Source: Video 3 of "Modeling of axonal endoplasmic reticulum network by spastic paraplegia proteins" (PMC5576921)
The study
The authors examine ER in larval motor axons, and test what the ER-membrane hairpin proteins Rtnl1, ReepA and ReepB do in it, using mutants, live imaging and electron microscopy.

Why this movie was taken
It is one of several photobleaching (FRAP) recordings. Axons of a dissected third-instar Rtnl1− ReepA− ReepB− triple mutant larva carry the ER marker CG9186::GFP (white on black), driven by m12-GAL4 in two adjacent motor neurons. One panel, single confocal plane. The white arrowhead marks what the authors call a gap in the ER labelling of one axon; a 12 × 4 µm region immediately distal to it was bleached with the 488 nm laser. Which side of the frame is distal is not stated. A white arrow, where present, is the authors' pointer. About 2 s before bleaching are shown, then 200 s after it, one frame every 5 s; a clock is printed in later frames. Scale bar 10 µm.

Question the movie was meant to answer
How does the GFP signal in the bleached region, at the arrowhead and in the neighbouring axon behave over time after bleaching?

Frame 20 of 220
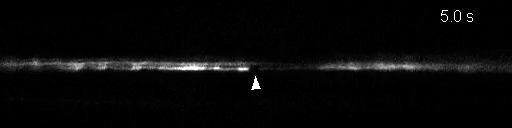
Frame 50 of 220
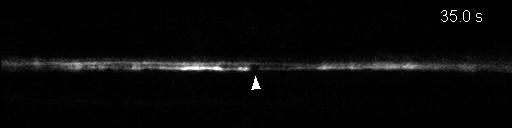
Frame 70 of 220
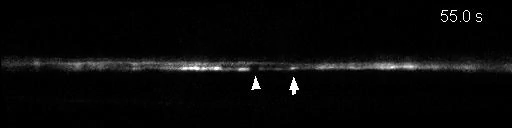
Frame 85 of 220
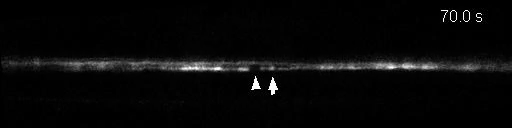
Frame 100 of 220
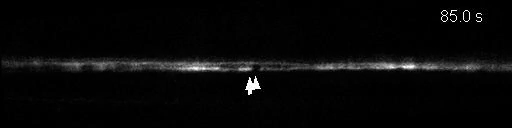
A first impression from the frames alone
Refilling is even in the neighbour but weak near the gap in the gapped axon. Seen: the neighbour's thread recovers on both sides of the gap's position and nears the brightness of its unbleached ER. In the gapped axon the thread stays dim near the gap and is brighter toward distal ER, with no later catch-up. Established: a continuous membrane fed from both ends refills more evenly than one fed from one end. Inference: the gap blocks most diffusion from proximal ER. The neighbour is only a partial control because it starts dimmer and haze from the other axon overlaps it.

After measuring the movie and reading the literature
Bleached ER refills poorly beside its gap
In a mutant fly axon with a break in its endoplasmic reticulum, bleached membrane protein returns poorly beside the break while the neighbouring axon refills fairly evenly, as the authors already reported, but the lasting unevenness appeared in only one of three such axons that I measured.

The first reader saw bleached ER refill weakly beside a gap while the neighbouring axon refilled evenly. I separated the two axons and followed each along its length. In this movie the contrast is present. Next to the gap the axon regained 0.11 of what it lost by 35-50 s and still 0.11 at the end; its far end reached 0.37 and 0.30. The neighbour reached 0.22 and 0.33, then 0.52 and 0.61. The gapped axon began twice as bright there, so the two finish at similar absolute brightness.

The evidence against a broader claim comes next. The lasting deficit occurs in 1 of 3 gapped axons measured, and the early one in 2 of 3; Video 4 lacks it, though its gap moves. Uneven refilling also occurs in both wild-type axons of Video 1, in the opposite direction. In 3 of 3 pairs the end away from the gap also regained less than the neighbour, which a gap alone does not predict. The lack of late catch-up is confounded, because unbleached ER beside the gap loses more than half its brightness, and correcting for this makes the near-gap signal continue to rise.

The best explanation remains that the gap strongly restricts diffusion of ER membrane protein. My first diffusion fits favoured a sealed end but assumed that the ER across the gap stayed fully bright, which it did not. With measured brightness at both ends, a freely open end still fits worst in 2 of 2 gapped axons (rms 0.170 and 0.159, against 0.107 and 0.124 sealed), while this movie's neighbour prefers an open or leaky end. A small leak fits as well as none, so the data show strong restriction, not a perfect barrier. Lower mobility along the whole gapped axon is a live rival or addition. What is seen is reduced, uneven fractional recovery. A physical break and its cause are untested here; the deciding experiment, bleaching gapped and ungapped stretches of one axon, cannot be done with these files.

The source paper already reports recovery from the end opposite the gap and none across it, and concludes that gaps are barriers. Its kymographs show four gapped axons, including one with the particle seen here. Only ungapped axons are plotted as curves. Earlier FRAP work showed broken ER continuity in hippocampal neurons. What remains new is numerical: a looser limit on the leak and the weaker recovery at the far end. The main finding is not new.

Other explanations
1. Lower mobility or sparser connections along the whole gapped axon, not only at the gap (about 20% as main cause). For: point (b), 3 of 3; fitted D is lower than in the neighbour (0.13-0.19 v 0.16-0.39; Video 2 0.05-0.09 v 0.23). Against: it does not explain the near/far gradient or the poor fit of an open end in this movie. It may add to a barrier.
2. Uneven focus loss alone (about 5%): proximal ER dims to 0.47, right flank to 0.80. It explains the late plateau, but not the asymmetry at 35-50 s when the left flank was still about 0.8.
3. Deeper bleaching near the gap: first post-bleach fraction 0.12 v 0.28, and the effective bleach ends short of the drawn box. The gain measure removes the starting offset and the deficit stays, but the nearer unbleached edge still favours the far bins.
4. Haze from the brighter axon flattering the neighbour: minor near the gap, where threads are 5 px apart; larger farther on.
5. A small leak through thin ER: not excluded (0.005-0.01 um/s).

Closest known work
PMC5576921 (opened): same movie, same claim in words and kymographs. Left as new: only numbers, namely the profiles, the leak limit and the finding that the far end also regains less than the neighbour.
PMC2668765 (opened): glutamate/NMDA-induced ER fission in hippocampal neurons, FRAP with compartment modelling shows broken or much reduced continuity; same logic, different cell, luminal marker and cause.
PMC10072275 (opened): Rtnl1 loss at presynaptic terminals; cites the 2017 paper for axonal discontinuity; no gap-FRAP in the passages read.

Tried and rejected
Three brightness corrections (none, interpolated, left flank): the near/far contrast in this movie survives all; 'no catch-up' does not. Left-flank correction fits poorly (rms 0.241-0.247 for leak 0-0.05) and gives no leak limit.
First model (ends fixed at full brightness): leak 0 in the gapped axon, but the neighbour cut at the same place also fitted a closed end (0.074 v 0.159 open). Replaced by measured-flank ends, where the neighbour prefers an open or leaky end but zero leak is no longer preferred in the gapped axon.
Video 2: asymmetry gone by 95-115 s (+0.02) and 185-200 s (+0.08, interval -0.05 to 0.21); flanks fall to about half. Video 4: no near-gap deficit at 35-50 s (+0.08) or at the end (+0.06); its gap moves and its threads lie about 4-5 px apart, so it is a weak test. Video 1: both wild-type axons recover unevenly, worse at the distal end (+0.67 and +0.51 at the end), and fits are poor.

